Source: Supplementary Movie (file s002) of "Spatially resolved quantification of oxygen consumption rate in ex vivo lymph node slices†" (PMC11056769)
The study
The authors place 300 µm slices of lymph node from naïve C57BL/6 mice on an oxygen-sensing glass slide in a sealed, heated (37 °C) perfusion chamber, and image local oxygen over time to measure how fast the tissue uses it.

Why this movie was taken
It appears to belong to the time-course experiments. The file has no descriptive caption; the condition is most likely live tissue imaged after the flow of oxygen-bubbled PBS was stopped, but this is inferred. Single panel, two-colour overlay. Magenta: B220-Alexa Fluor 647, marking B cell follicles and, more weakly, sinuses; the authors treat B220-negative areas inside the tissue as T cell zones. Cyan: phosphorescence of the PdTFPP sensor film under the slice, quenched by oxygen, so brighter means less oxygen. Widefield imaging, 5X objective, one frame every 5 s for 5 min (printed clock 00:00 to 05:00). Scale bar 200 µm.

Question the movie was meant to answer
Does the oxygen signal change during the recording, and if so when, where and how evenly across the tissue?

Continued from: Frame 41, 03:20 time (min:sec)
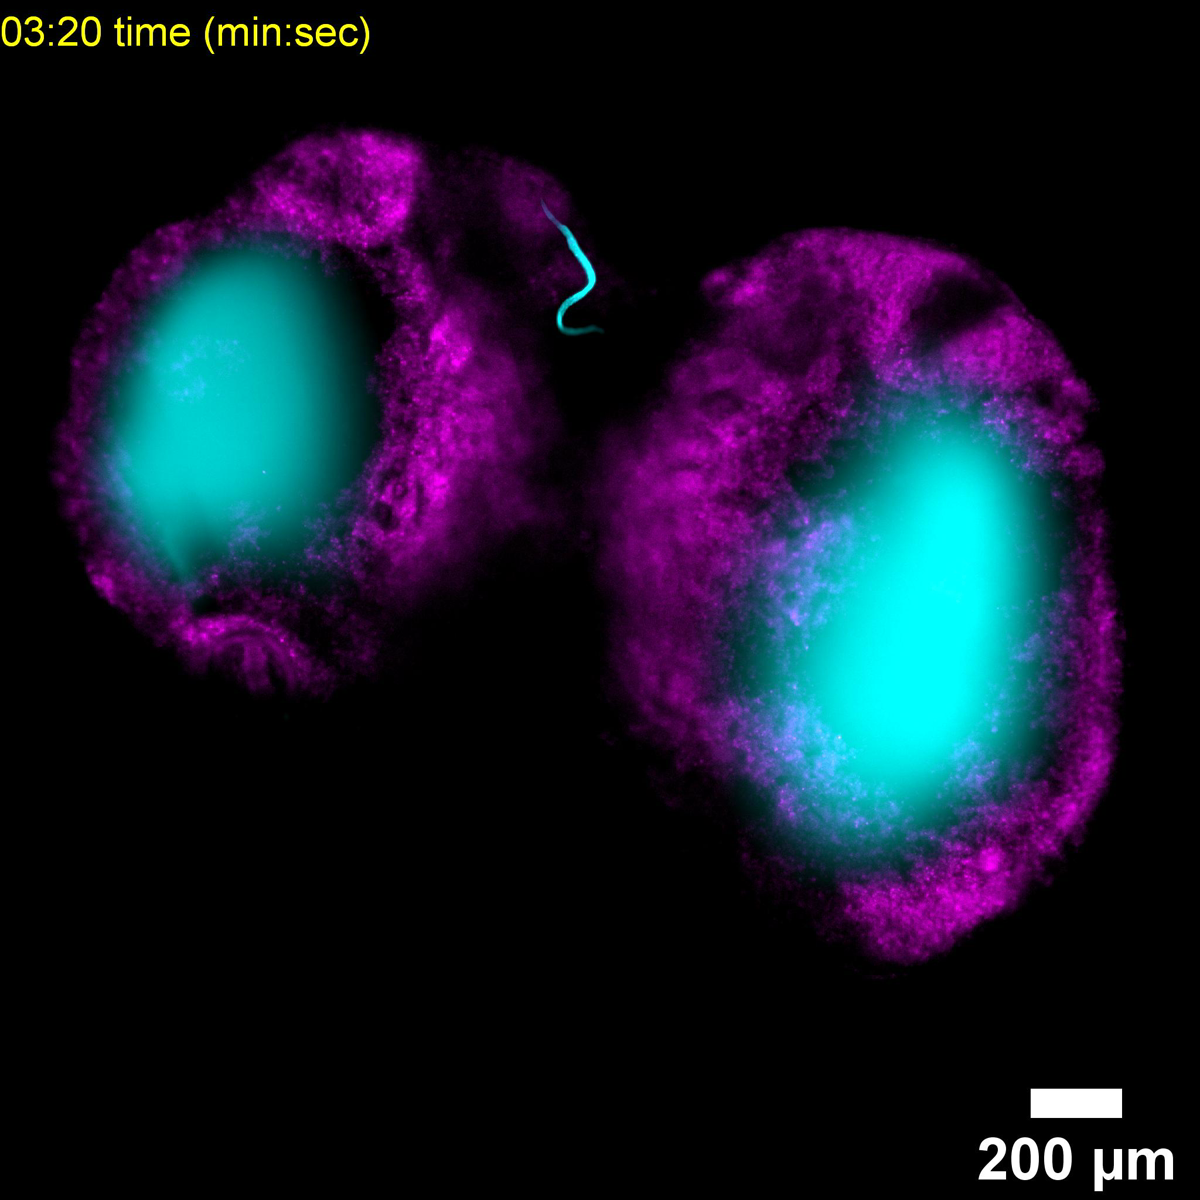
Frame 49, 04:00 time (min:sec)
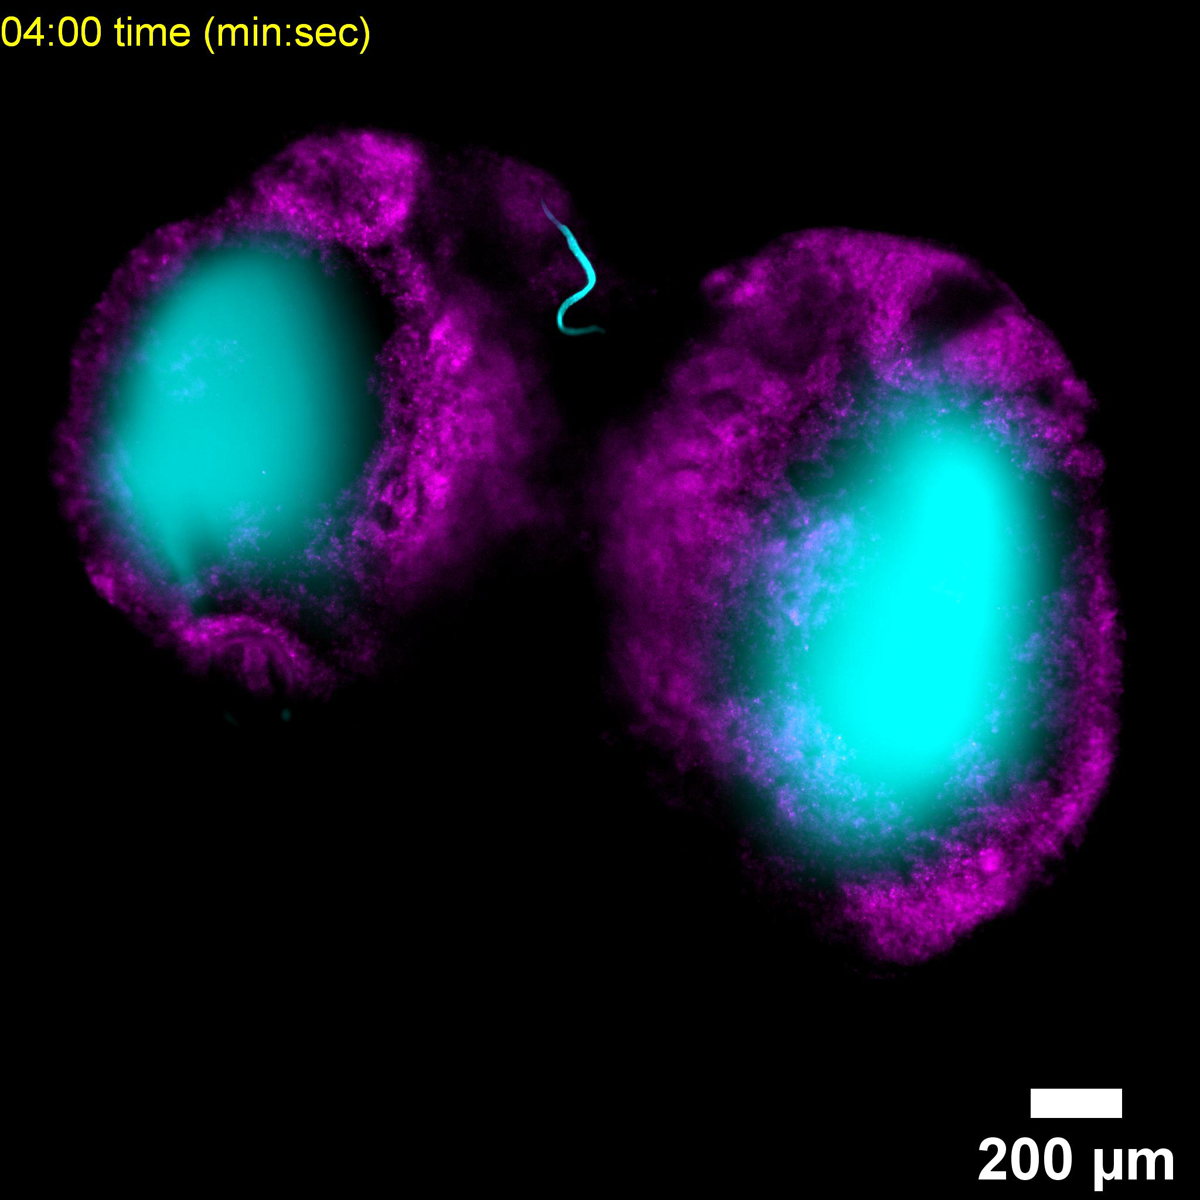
Oxygen use and diffusive supply look close to balanced in the cores, while the tissue around them keeps losing oxygen. The middle of the smaller section's core brightens by only about 4%, yet its lower end and the side facing its neighbour gain clearly more, and the depleted area grows from 0.45 to 0.50 mm². A core that has nearly stopped changing inside a margin still losing oxygen fits near-exhaustion at the sensor.

In the larger section, the area at the display maximum widens by about half, and signal rises beneath the flanking B220-positive tissue. B cells there therefore sit in falling oxygen too, whether they consume it themselves or lose it to the core. Most of the outer rim remains below the cutoff. Mitochondria at the depleted margins are probably limited by oxygen delivery, so the stalled core signal should not be read as lymphocytes dying or lowering their demand. Just outside the smaller section's lower edge, a faint spot and arc now follow the round, bubble-like outline there; this is probably light from the depleted sensor bent at the bubble's edge, not oxygen-poor medium.

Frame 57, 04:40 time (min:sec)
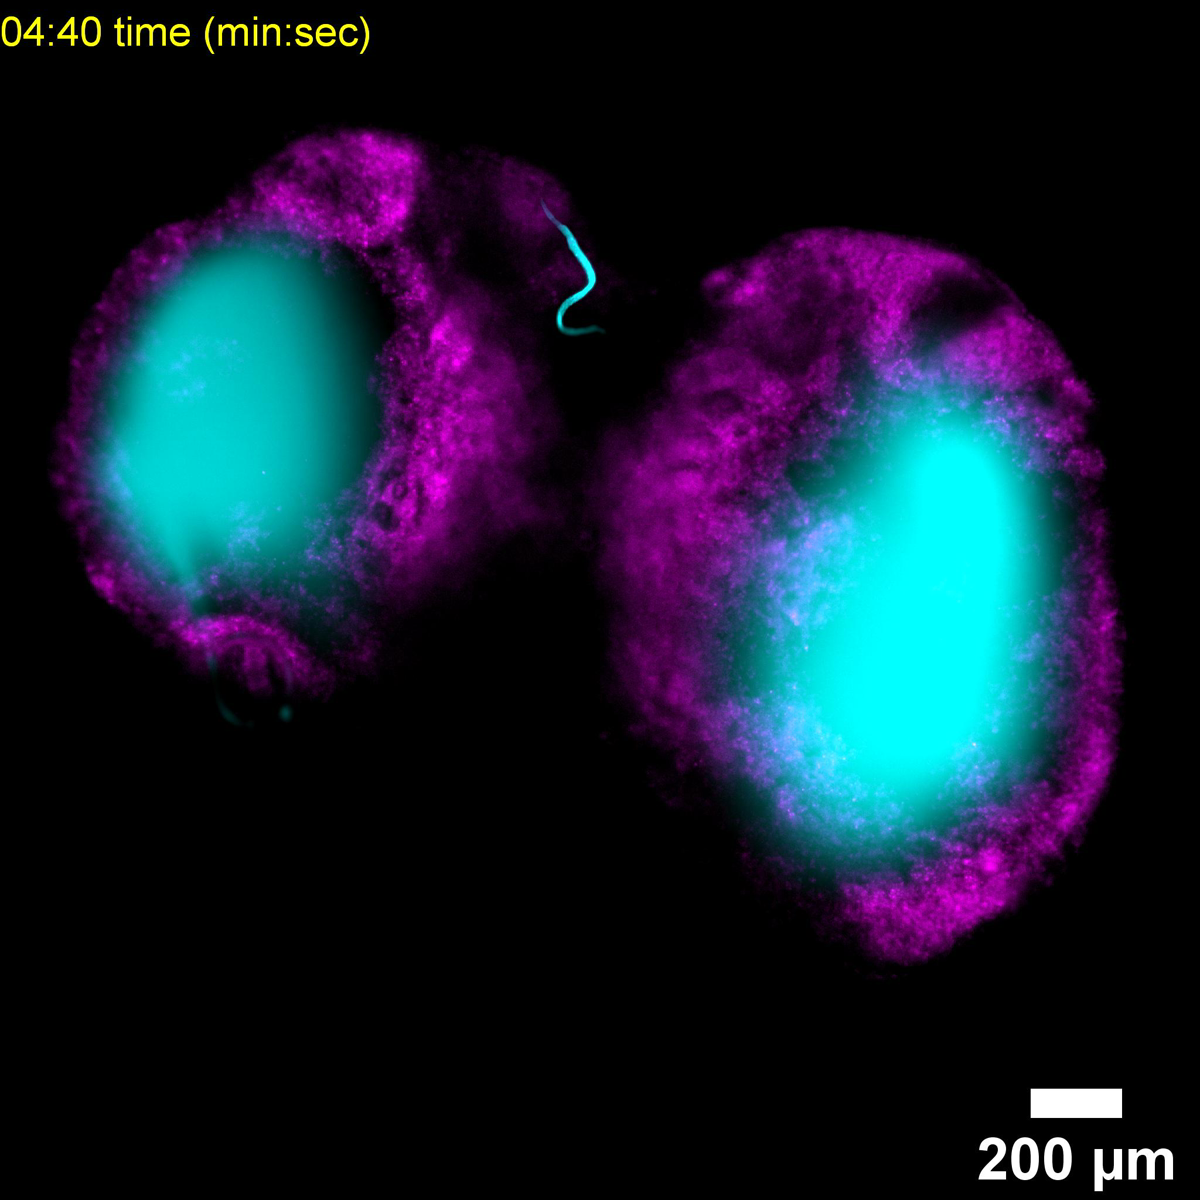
Oxygen use and supply are now nearly matched in both cores, and the remaining loss is at their margins. The smaller section's plateau gains about 1% in brightness, while its depleted area grows about 8%, to 0.54 mm², at its lower end and toward the neighbouring section. In the larger section, the area at the display maximum widens by about a quarter, so the tissue around the core is still losing oxygen, though far more slowly than in the first two minutes.

The rim probably persists because lymphocytes there receive oxygen from trapped medium at the tissue edge and consume much of it before it can reach the core. The remaining slow spread may mean that this reservoir is itself running down, but the medium stays below the display cutoff except for the arc and spot at the smaller section's lower edge. That arc is longer and brighter than at 04:00; because it traces the bubble-like outline, it is weak evidence for depleted medium. The depleted territory still crosses from B220-negative into B220-positive tissue, so these late frames show geometry and supply more than a difference between B and T cell respiration.

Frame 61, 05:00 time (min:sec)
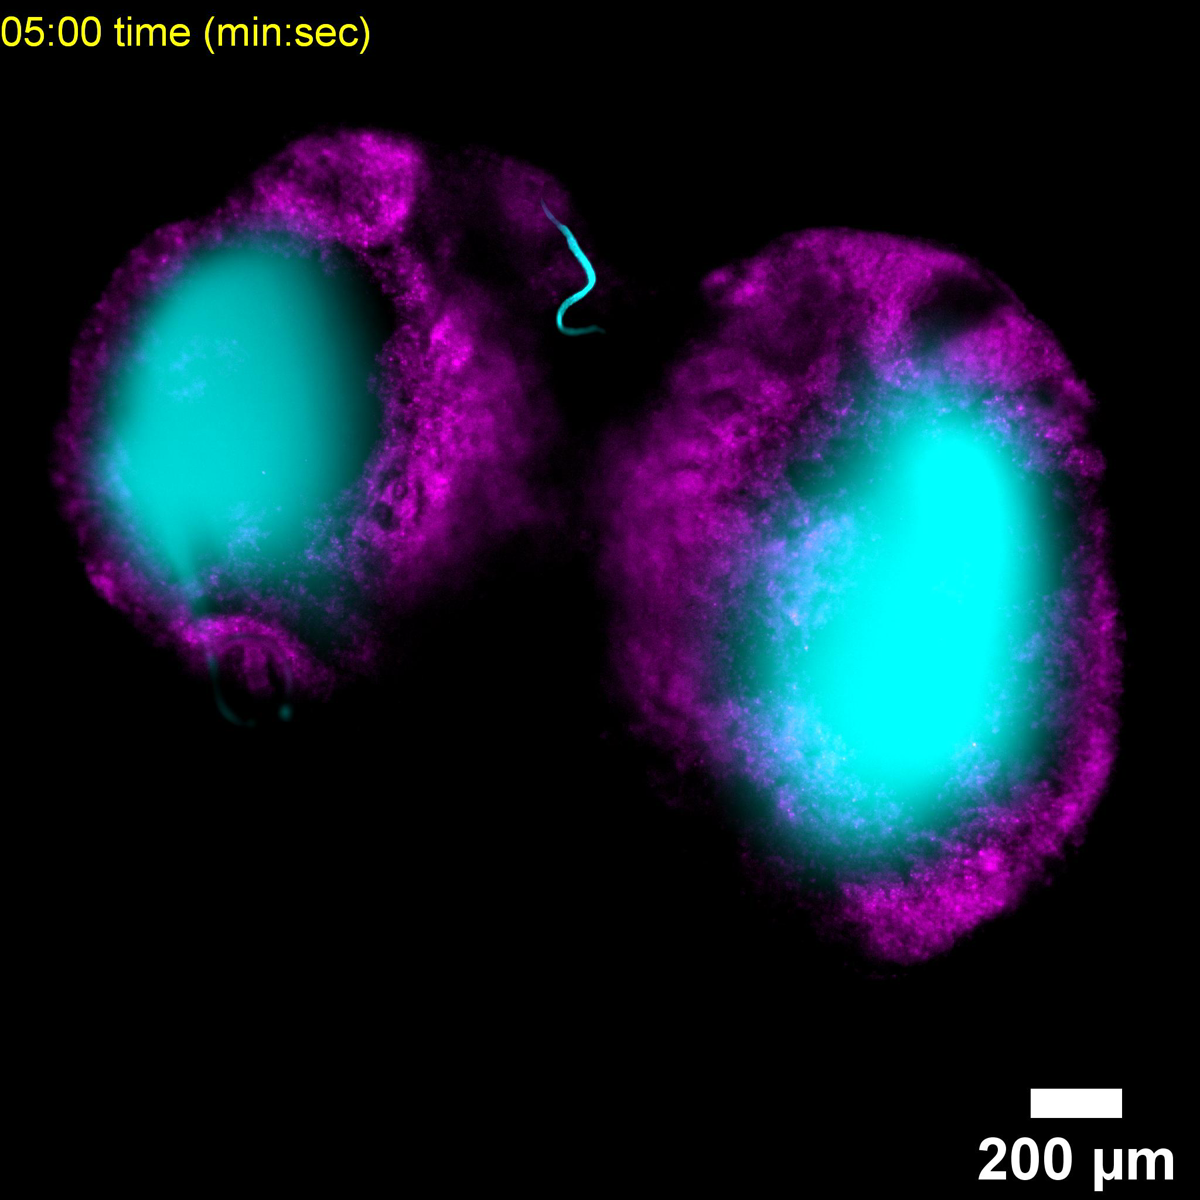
Oxygen use and supply stay nearly matched as the recording ends. The smaller section's plateau does not brighten further, and the larger core's edge gains only slightly, mainly where it is still below the display maximum. A steady balance and an exhausted core can coexist here: a respiring rim that consumes incoming oxygen can hold a nearly oxygen-free interior.

Over the whole movie, depletion became visible after about half a minute, first in the smaller section's B220-negative core and then in the larger one. It built fastest between about 00:50 and 02:00, then slowed. It was uneven: interiors lost oxygen first and B220-positive tissue beside them followed. By the end about 53% of the smaller section and 61% of the larger had crossed the cutoff, but roughly a fifth to a quarter of the outermost 100 µm had. This fits stopped flow over living, respiring tissue, but the movie itself has no killed-tissue or flowing control. Diffusion, slice geometry and the display limits prevent ranking B and T cell respiration by brightness; calibrated early rates would be needed.

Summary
Lymphocytes in these slices use oxygen in mitochondrial respiration, and without blood flow they depend on diffusion from the surrounding medium. PdTFPP phosphorescence reports the balance beneath the tissue. At 00:00 both sections were oxygenated enough to show no signal. Depletion appeared faintly in the smaller section's B220-negative core at 00:30 and in the larger one's at 00:40. The cores looked about equal at 01:20, and by 02:00 the larger had overtaken. By 03:20 the outer part of the smaller core had become a fairly even plateau, and the centre of the larger core (about 0.09 mm²) had reached the display maximum.

From then to 05:00 the cores changed little, but their margins kept losing oxygen: the depleted area grew from 0.45 to 0.55 mm² in the smaller section and from 0.78 to 0.89 mm² in the larger, increasingly beneath B220-positive tissue. Most of the outer rim stayed below the cutoff, probably because oxygen entered there from trapped medium. The late pattern fits respiration limited by delivery: rim cells intercept incoming oxygen and leave the core nearly depleted. Glycolysis, cell death and true oxygen levels were not measured.

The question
Yes, the oxygen signal changes, and unevenly. No tissue signal is visible at 00:00; onset falls at 00:30–00:40, displayed growth is strongest between about 00:50 and 02:00 and has roughly halved by 03:00 (compare 00:00, 01:20 and 02:40). Between 04:00 and 05:00 the cores are nearly alike while the margins still creep outward. Depletion starts in the largely B220-negative interiors and spreads into neighbouring B220-positive tissue. By 05:00 it has crossed the cutoff under about 80% of B220-negative area in both sections, a third to a half of B220-positive area, and about a fifth to a quarter of the outermost 100 µm. The movie answers when and where clearly. It answers how evenly only partly, because the display hides early losses and saturates in the larger core. It cannot say whether T cell zones respire faster than B cell follicles, since position and lymphocyte type overlap, and it contains no flowing or killed-tissue control. Of the paper's two companion movies, one shows another slice with no sensor signal for 5 min, as a control might, though its condition and display scaling are not stated. The other shows two lobes depleting from 00:10 and 00:20, again starting off-centre within B220-negative tissue.

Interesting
1. The smaller section's core depletes off-centre, and B220-negative tissue facing its neighbour stays dark longest, with a narrow crescent left at 05:00. Sinuses or a gap beneath the slice may admit medium there, or fewer cells may respire. A similar late, dark B220-negative strip faces the neighbouring lobe in one companion recording, which makes geometry a likelier cause than a local accident, without proving it. Mapping thickness, nuclei and T cells, then turning the slice over, would help.

2. Dense B220-positive patches at the outer edge, probably follicles, stay mostly dark while sparser B220-positive tissue beside the larger core depletes. Edge resupply is the likeliest reason, though resting follicular B cells may also respire less. Calibrated early rates in slices trimmed to put follicles inside, with and without rotenone plus antimycin, would separate these.

3. A round dark spot at the larger section's upper edge, about 75 µm across at the start, shrinks steadily and is gone by about 03:15. The shrinking round outline and curved inner image suggest a gas bubble dissolving, which would supply oxygen locally. A second round outline distorts the smaller section's lower edge, and an arc and spot of sensor signal brighten along it from about 03:20, probably light bent by another bubble. The lower end of that core also depleted late, so a bubble there may have fed it oxygen. This is a guess; brightfield imaging with degassed medium would test it.

